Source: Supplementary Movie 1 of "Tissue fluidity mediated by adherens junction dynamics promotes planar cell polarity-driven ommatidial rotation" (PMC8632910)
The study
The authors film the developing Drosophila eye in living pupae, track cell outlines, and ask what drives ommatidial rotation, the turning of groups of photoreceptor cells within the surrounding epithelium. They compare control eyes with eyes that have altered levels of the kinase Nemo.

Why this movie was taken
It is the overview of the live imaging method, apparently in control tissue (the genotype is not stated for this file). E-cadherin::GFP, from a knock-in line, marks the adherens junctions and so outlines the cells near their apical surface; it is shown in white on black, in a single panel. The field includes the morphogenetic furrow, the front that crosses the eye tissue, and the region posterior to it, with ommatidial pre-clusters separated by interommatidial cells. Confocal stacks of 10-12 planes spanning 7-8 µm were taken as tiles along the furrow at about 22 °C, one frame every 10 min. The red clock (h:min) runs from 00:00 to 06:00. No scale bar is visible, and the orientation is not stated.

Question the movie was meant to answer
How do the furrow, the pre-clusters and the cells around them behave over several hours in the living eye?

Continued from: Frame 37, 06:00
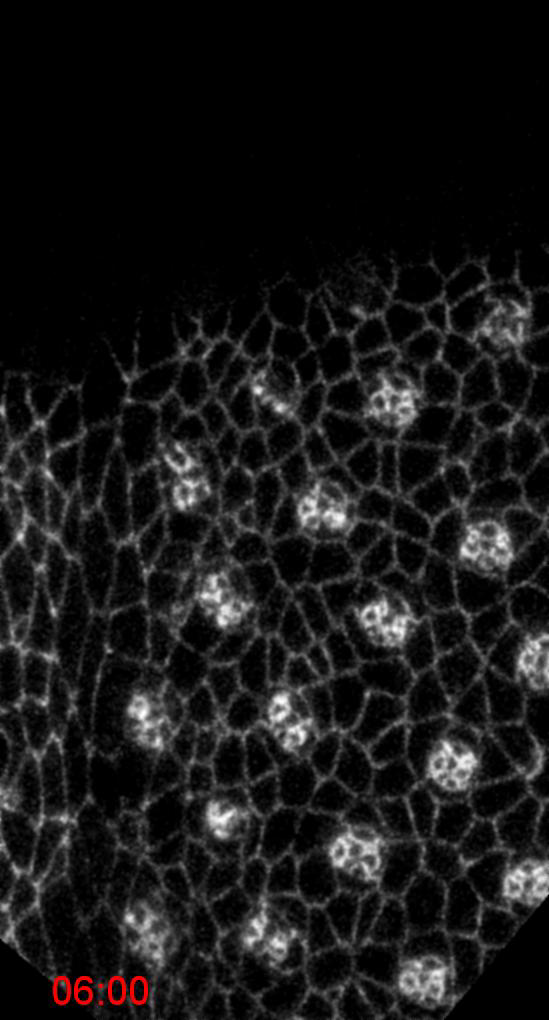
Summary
The eye epithelium is patterned by a moving furrow. Cells ahead of it narrow, founder cells are enclosed by E-cadherin-rich junctions, and the clusters mature and rotate while the surrounding cells divide. At 00:00 the sequence already exists in space, from large anterior cells through crowded tiny apices to paired rings. The front pulls ahead of the youngest clusters mostly in the first three hours. Behind it, two columns resolve from compact knots into pairs of rings stacked parallel to the furrow, one at about 01:10-02:20 and the next at about 02:30-04:00. Presumed mitotic rounding recurs on both sides of the furrow, densely at 02:50, with two-lobed or pinched cells at 02:40-03:00 and 03:20-03:50 supporting division. Flanking clusters part around rounded cells, then recover (00:50-01:10, 04:50-05:10). By 06:00 the oldest clusters are compact rosettes of several bright rings, as expected from recruitment of R1/R6 and R7, and interommatidial cells still form a continuous junctional network between them.

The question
The movie answers it largely. The furrow advances by a little more than one column spacing, two new columns become ordered, and the clusters farther back rotate within a tissue that is itself dividing. In eight older clusters the bright E-cadherin axis, thought to be dominated by R2/R5 junctions [PMC6731590], turns by roughly 35-40° on average over six hours, nearly all in the same sense, as expected within one half of the eye. The youngest column does not turn measurably after it opens, and the cluster lattice turns only about 4°, in the opposite sense. Single 10-60 min steps hide the turn in scatter. Added R1/R6 cells probably exaggerate it in the oldest rosettes. With no Nemo comparison, identity markers or force measurements, this movie cannot say what drives rotation.

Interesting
First, mitotic cells push clusters apart reversibly. Neighbouring clusters are about 8% farther apart than usual when a large rounded cell lies between them, and recovery can lag. Yet the turn has one direction and builds over hours, so rounding looks like mechanical noise on rotation rather than its cause. I am confident of the association, less of the cause; blocking mitotic entry with *string* loss and tracking cluster spacing and angle would test it.

Second, cells ahead of the furrow divide with daughters stacked parallel to it (03:20-03:30, 03:40-03:50). Tissue stretch may orient their spindles. Few cases were seen, so confidence is moderate; spindle and histone markers, with laser cuts to relieve tension, would test it.

Third, the youngest column at 01:40 is still the youngest clear one at 06:00, while the tiny-apex band becomes indistinct and the front gains far less ground in the last three hours than in the first. The furrow may be slowing late in its passage, or imaging may have stressed it. Confidence is low, because focus and the narrow anterior field limit the view; a wider field, lower light dose and an Atonal reporter would separate these.

